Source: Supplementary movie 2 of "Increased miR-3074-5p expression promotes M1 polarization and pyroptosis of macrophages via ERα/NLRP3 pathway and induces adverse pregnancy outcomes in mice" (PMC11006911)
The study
The authors examine what the microRNA miR-3074-5p and estrogen receptor alpha (ERα) do in macrophages, and whether this matters for pregnancy, using mice and human cell lines.

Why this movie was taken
It belongs to a set of four time-lapse movies testing whether factors released by macrophages affect trophoblast cells. A spheroid of human trophoblast cells (HTR-8/SVneo, stably expressing EGFP, green) sits on human endometrial stromal cells (T-HESC, decidualized in culture, membranes labelled with PKH26 dye, red). After 6 h of co-culture, 50% conditioned medium from THP1-derived macrophages was added. The macrophages had received negative control RNA, miR-3074-5p mimics, ERα siRNA or LPS. The movie is not labelled; from the listing order it is probably the miR-3074-5p mimic condition, but this is unsure. Single panel, live confocal volume shown as a tilted 3D box. The paper states 1 h intervals for 10 h; the file has 15 frames, so exact timing is unsure. No clock or scale bar is visible in the frames supplied.

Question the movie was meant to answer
Does the area covered by the green spheroid on the red layer change over time in this medium, and how?

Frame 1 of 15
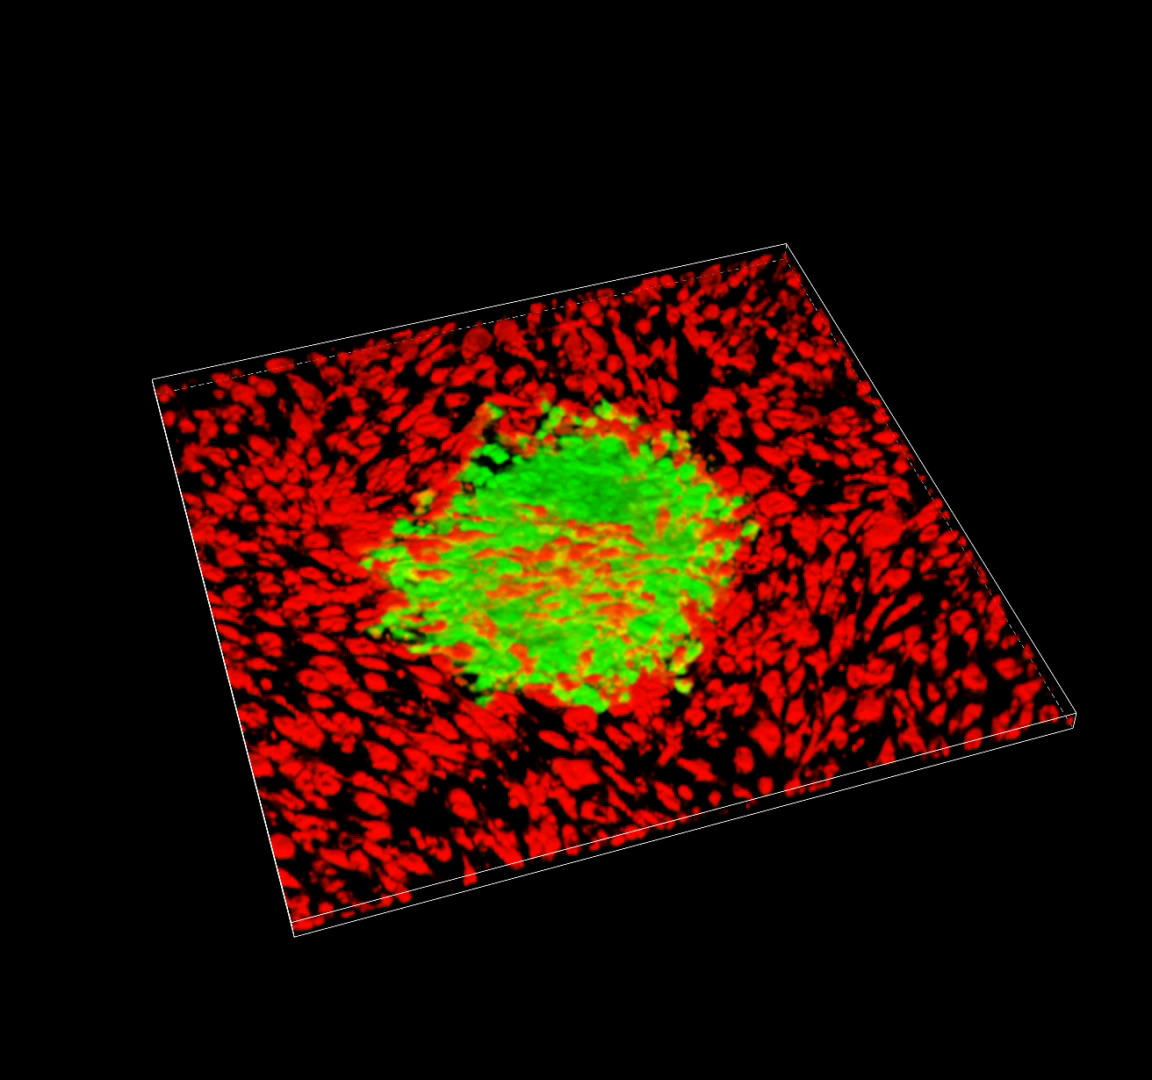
Trophoblasts from the spheroid have already attached and begun to spread over the decidualized stromal layer, a culture model of the stage when an embryo's outer cells invade the uterine lining. In pregnancy, extravillous trophoblasts loosen from their neighbours, grip the matrix through integrins, digest it with proteases and move between decidual cells, while decidual cells and macrophages promote or restrain them through secreted factors. Here macrophages contribute only their conditioned medium, probably from miR-3074-5p mimic-treated cells, so any effect must come from what they released. The test is whether the EGFP-positive territory grows, holds or shrinks.

After roughly 6 h of co-culture, the trophoblasts form a broad, cohesive patch rather than a ball. Its ragged rim, with small lobes and single rounded cells, suggests that edge cells are loosening from the mass. PKH26-labelled stromal cells show through the patch, especially across its middle, so trophoblasts either overlie them or have pushed between them; this rendered view cannot separate the two. Around the patch, stromal cells are plump to spindle-shaped, crowded against parts of its border and sparser elsewhere. Dark gaps may be bare substrate or thin, weakly stained processes. One frame cannot tell whether the border is advancing.

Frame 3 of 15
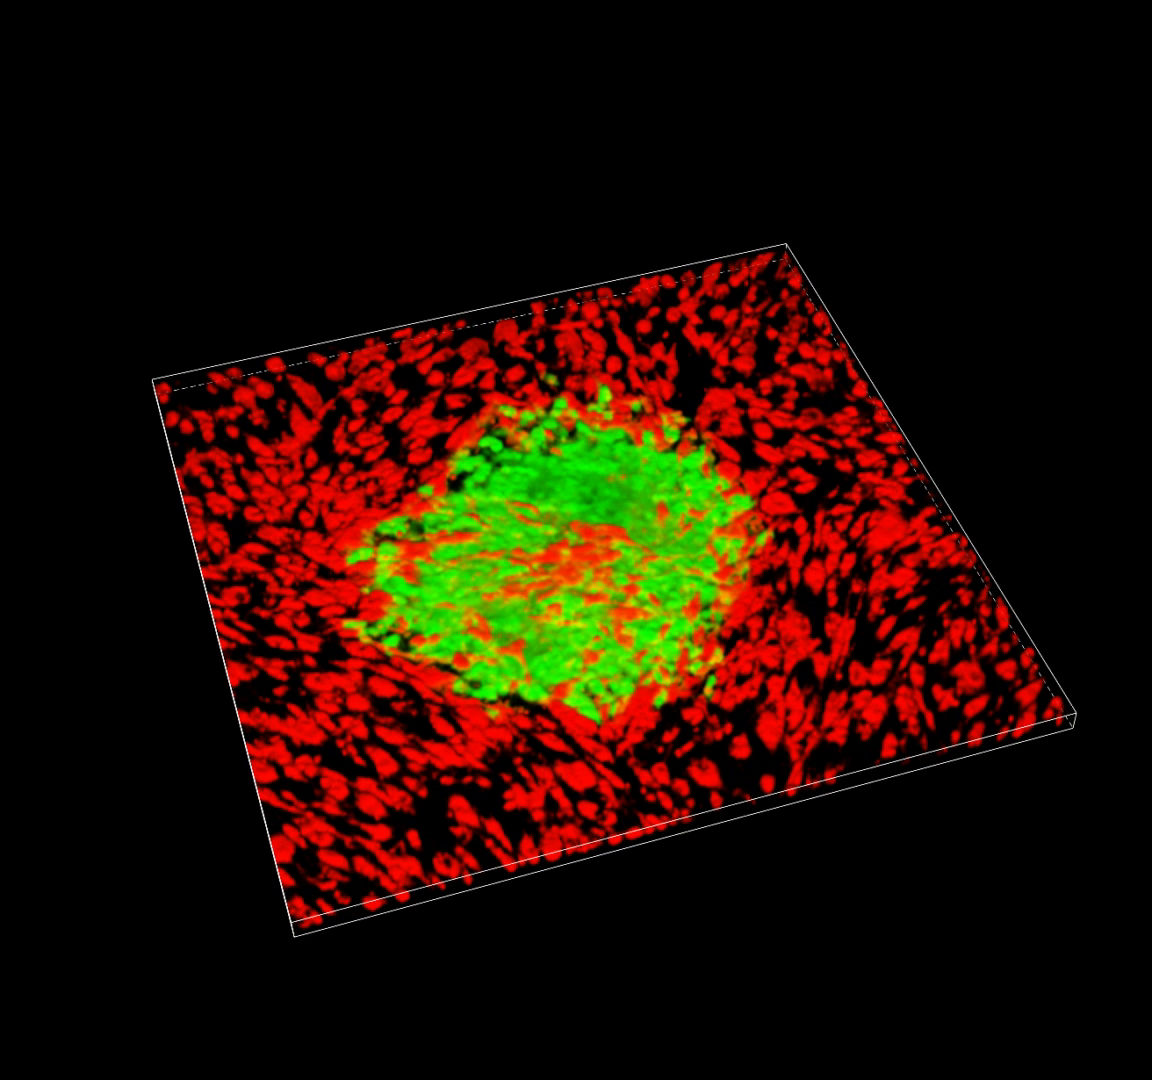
The trophoblast patch is spreading outward on nearly all sides. Its rim advances by roughly one cell width and its outline encloses about 16% more area, with a few EGFP-positive cells just beyond the far edge, while the bulk stays cohesive. Growth over two intervals with no obvious scattering fits edge cells crawling on the stroma and drawing followers along, as spheroids spread on adhesive layers in other systems; proliferation probably adds little this quickly.

The stromal cells yield locally. Along the near border they become more crowded and elongated, lying parallel to the rim, while cells farther away largely keep their places. They are probably being pushed aside and compacted, though they may also be actively realigning. In the patch's centre the stromal streaks stand out a little more, but because EGFP there weakens rather than because PKH26 rises. That fits a trophoblast layer that thins as cells move outward, and gives no sign of stromal cells gathering there; slight bleaching of EGFP could look similar. Any effect of the macrophage factors cannot be judged without the control movie.

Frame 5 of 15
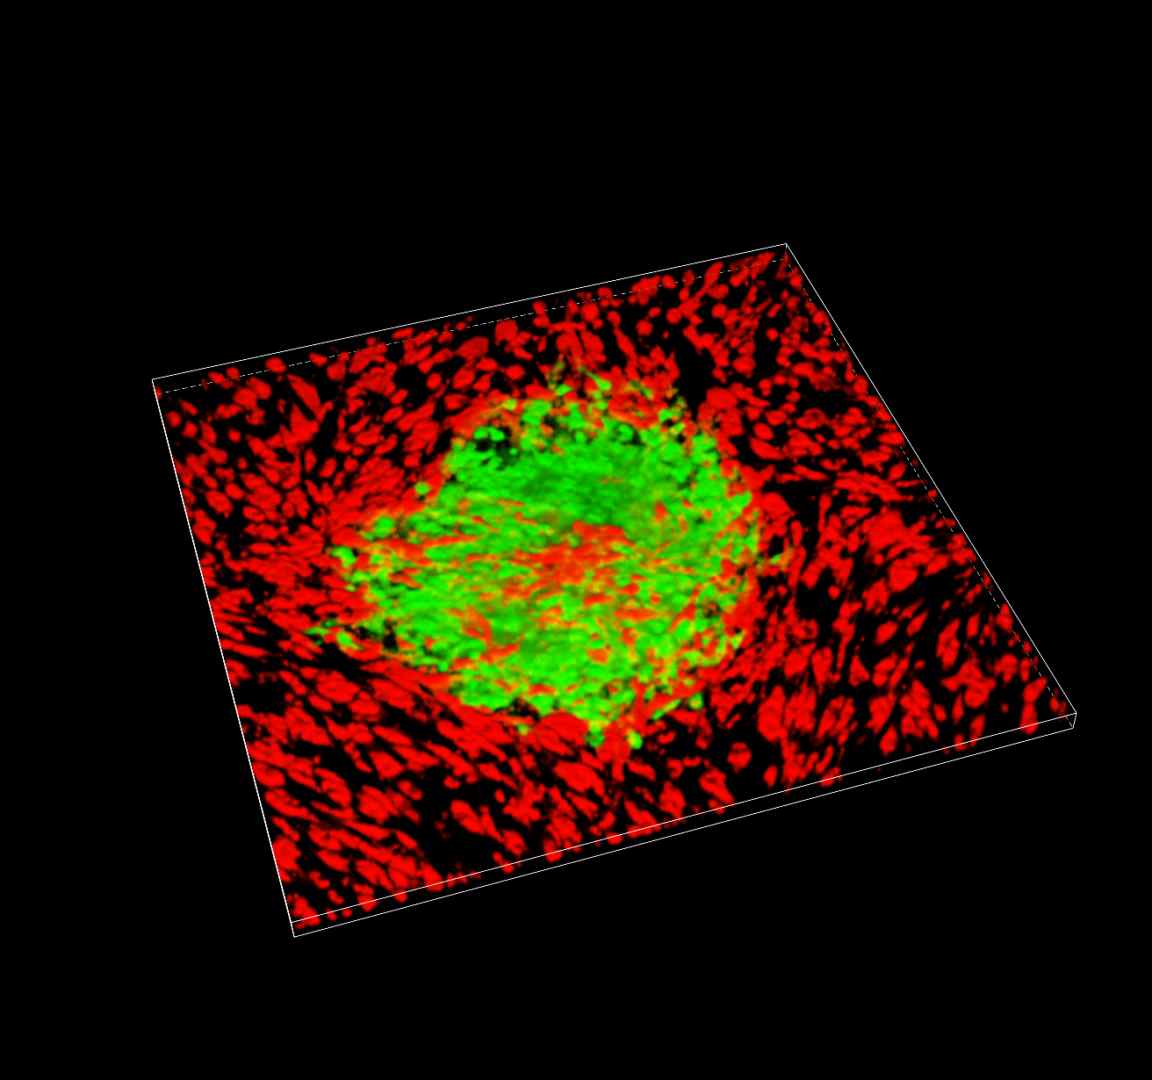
The trophoblasts keep gaining ground on a broad front. Most of the rim advances by half a cell to one cell width and the patch outline encloses about a tenth more area, with small groups running slightly ahead. On the left a tapering point one to two cells long extends step by step, cells at the near tip push past plump stromal cells, and a few EGFP-positive cells now sit just outside the right and far edges. This looks like a cohesive sheet spreading outward with leader cells finding routes between stromal cells, probably by integrin-based crawling with some loosening of cell-cell contacts. The cohesive bulk suggests most cells remain attached to one another.

The stroma may steer the leaders more than it holds the sheet back. Along the near-left border, stromal cells form an elongated band parallel to the rim, yet trophoblasts still advance there by about half a cell, so the band is being displaced or compacted rather than blocking them. Beside the left point stromal cells fan out from the patch and could guide cells along their length. Stromal streaks persist in the patch's centre without expanding, so progressive thinning there has little further support over this interval.

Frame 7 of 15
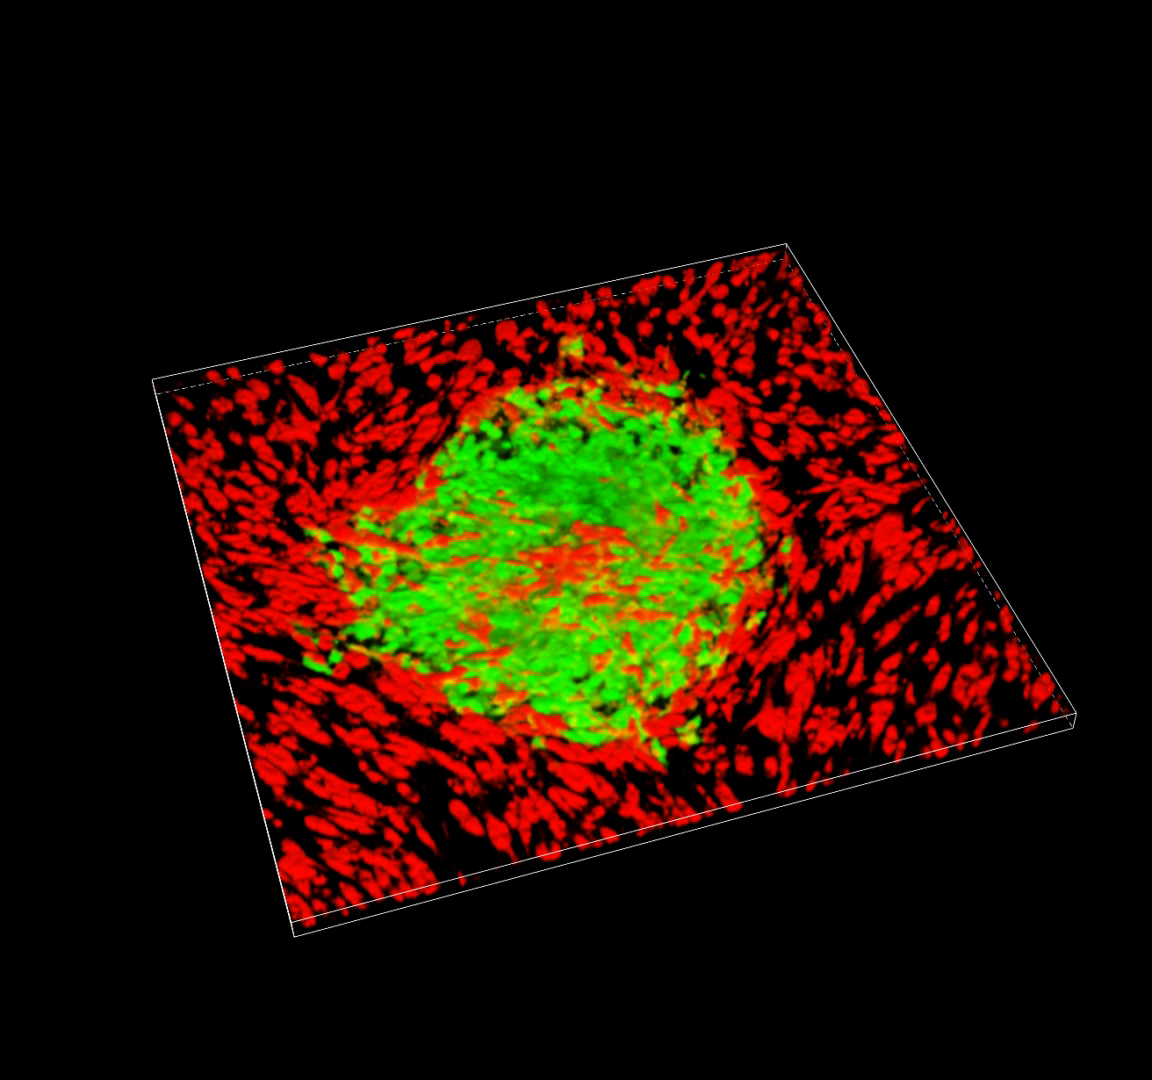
Trophoblasts are now starting to leave the patch, as well as extending its edge. At the far rim, a group that was drawn out into a thin strand now lies as a compact body one to two cells wide, beyond a strip of stroma. It has probably let go at the rear, although a thin, dim link to the patch could be missed. Its mixed EGFP and PKH26 signal may mean it overlaps a stromal cell or has picked up dye.

On the left, two separate points lengthen, and the lower one carries cells about a cell length farther out. Both run roughly along the neighbouring stromal cells' long axes, which supports the guidance idea without proving it. The near tip also advances, while the near-left border beside the parallel stromal band gains only about half a cell. Besides these leading groups, the far and far-right rim moves outward as a continuous front by a cell width or more, so the area inside the patch outline grows by about another tenth, at much the same pace as before. The centre, with its stromal streaks, is essentially unchanged.

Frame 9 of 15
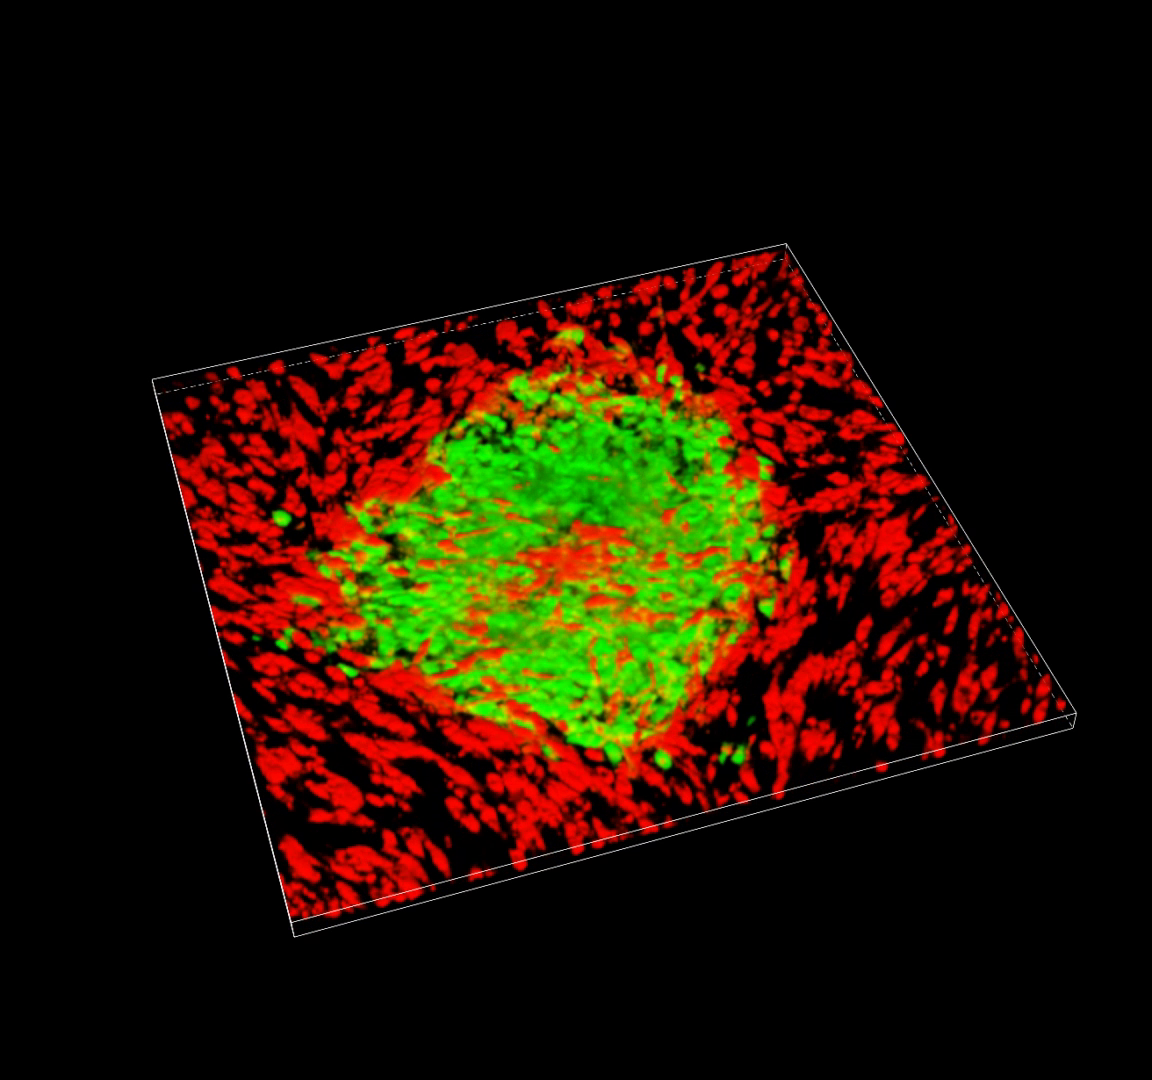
Trophoblasts are now also leaving as single cells and pairs, while the main patch advances more slowly. On the left, the leading cell of the upper point has broken away and rounded up, with a gap and stromal cells behind it. At the near tip, a pair has moved about two cell lengths into a sparsely populated gap, and another rounded cell sits just outside the rim. The compact group beyond the far rim remains there with no visible bridge, which supports its detachment.

Leader cells have probably pulled until their junctions with followers gave way. Rounding could mean weak grip, preparation for division or early death. On the lower left, the elongated leader draws back about a cell length toward the rim, so leading is not a one-way commitment. Another cell first reaches out ahead of it as a thin process, then appears as small EGFP-positive pieces, which could be fragments or a cell partly hidden by stroma.

The patch outline gains about 6%, its smallest step so far, with advance on the left, far-right and near-tip margins and little along parts of the far and near-right rim. The pair's path suggests that open space, as well as stromal alignment, may favour escape.

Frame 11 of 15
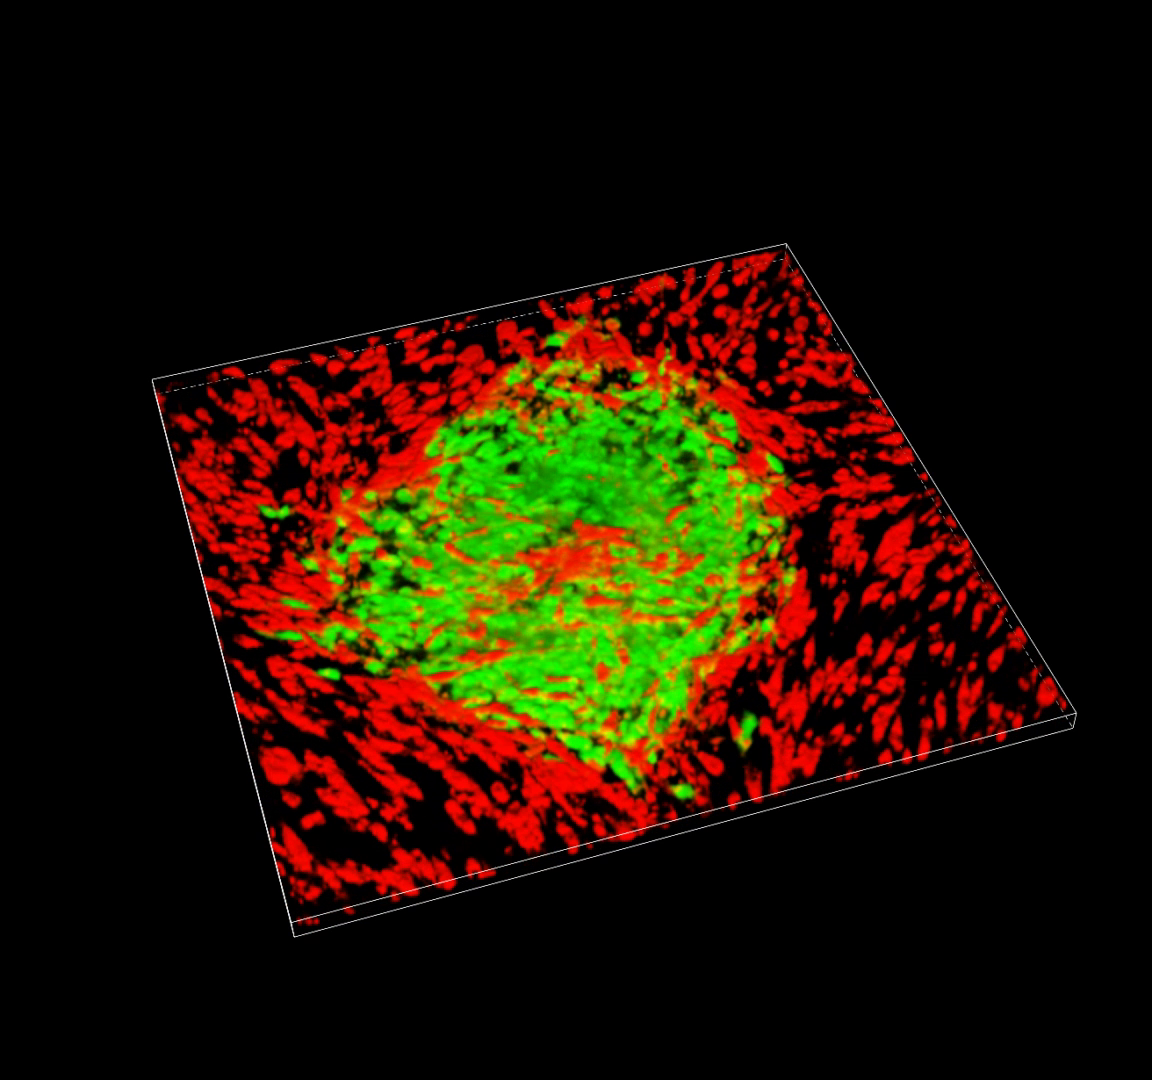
The trophoblast patch keeps widening as its rim loosens. The far, right and near-tip margins move outward by about a cell width, while on the left the continuous edge stays put and opens up: dark gaps appear between its cells, and a few separate trophoblasts lie ahead of it. The fraction of the rim that is bare nearly doubles, to about 4%, while the interior stays cohesive. Rim cells are probably weakening their junctions and spreading apart. The gaps are still small, so covered area and outer territory grow together, each by about 7 to 8%. On the right, the dense stromal band shifts outward by about a cell width ahead of the trophoblasts, which favours displacement over a fixed barrier.

The escaped cells appear viable and active. The rounded left cell splits into two touching lobes that then lengthen away from each other while still joined, a sequence that fits division much better than re-spreading or death. The small lower-left pieces are replaced by a spindle-shaped cell, which weakens the fragment reading. Near the tip, the single cell crawls farther out and the tip follows, but the pair mainly draws together and turns alongside a stromal spindle, suggesting contact guidance as well as movement into open space.

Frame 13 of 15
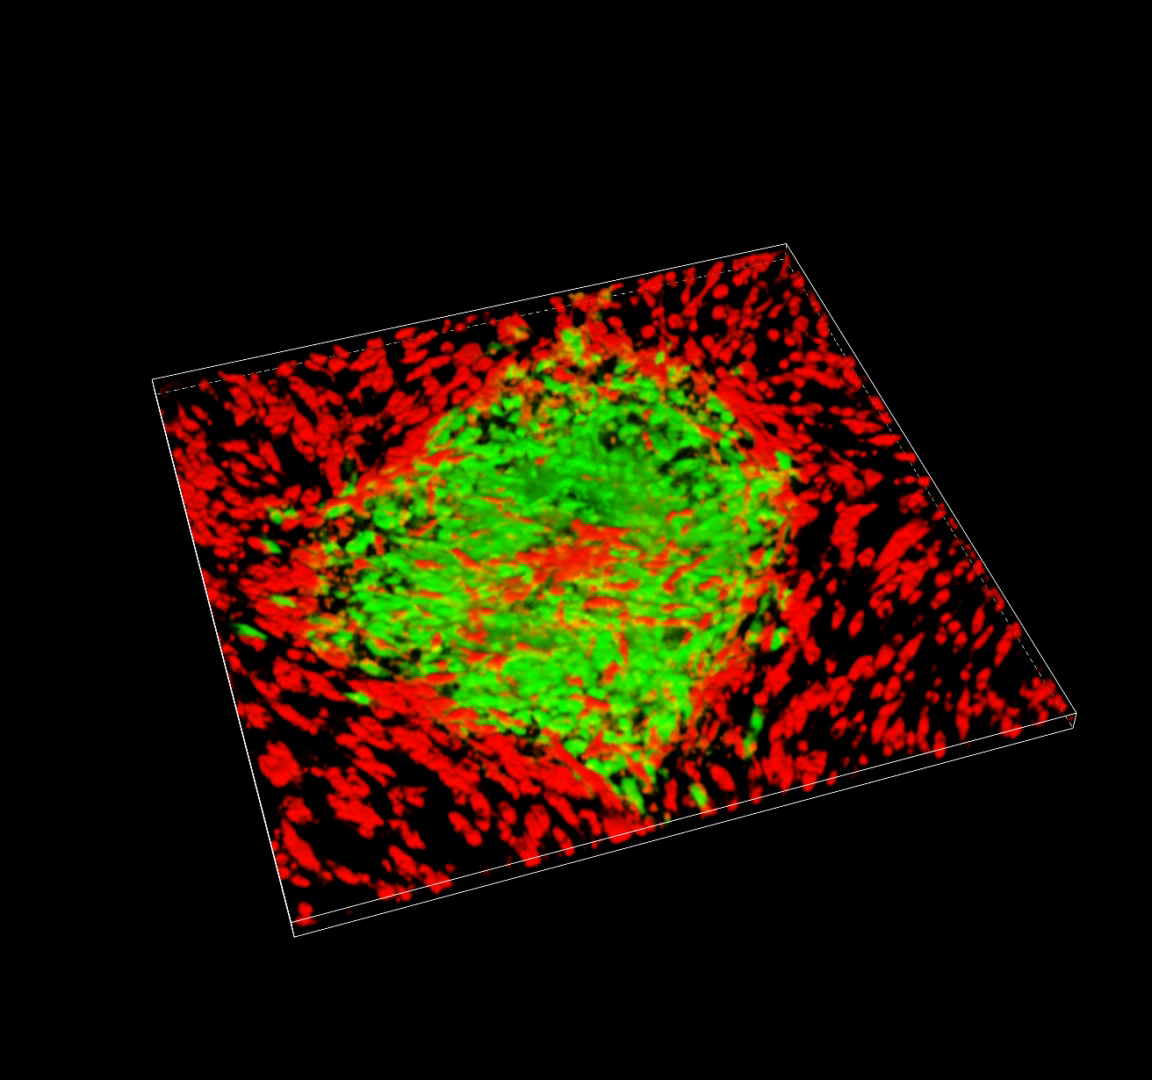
The trophoblasts continue to disperse from the rim, and their border with the stroma is becoming a mixed zone. On the left, the rim advances outward by about a cell width as it loosens, and one elongated cell crawls farther from the patch along its stromal neighbours. The earlier two-lobed cell is now drawing apart into two unequal bodies, as expected of daughters after division. The elongated cell just beside them is a new escapee, which came from the patch rim trailing a thin process.

On the right, cells come apart behind the dense stromal clump, which this time barely moves. Loosening there therefore seems not to need immediate stromal displacement. The escaped pair stretches, then separates slightly with little net travel, while the near tip advances by about a cell width.

At the far rim, the detached EGFP-positive group has kept its place and the advancing patch has caught up with it. Mixed EGFP and PKH26 signal now also appears beyond it, probably through intermingling, though dye transfer or overlap in depth could contribute. In the rim gaps, small rounded PKH26-positive bodies, much smaller than cells, are becoming common, some with mixed signal. They may be pieces of dying or torn stromal cells, or shed dye-laden membrane. The patch outline grows by about 8% and actual cover by about 6%, so gaps cost only a little.

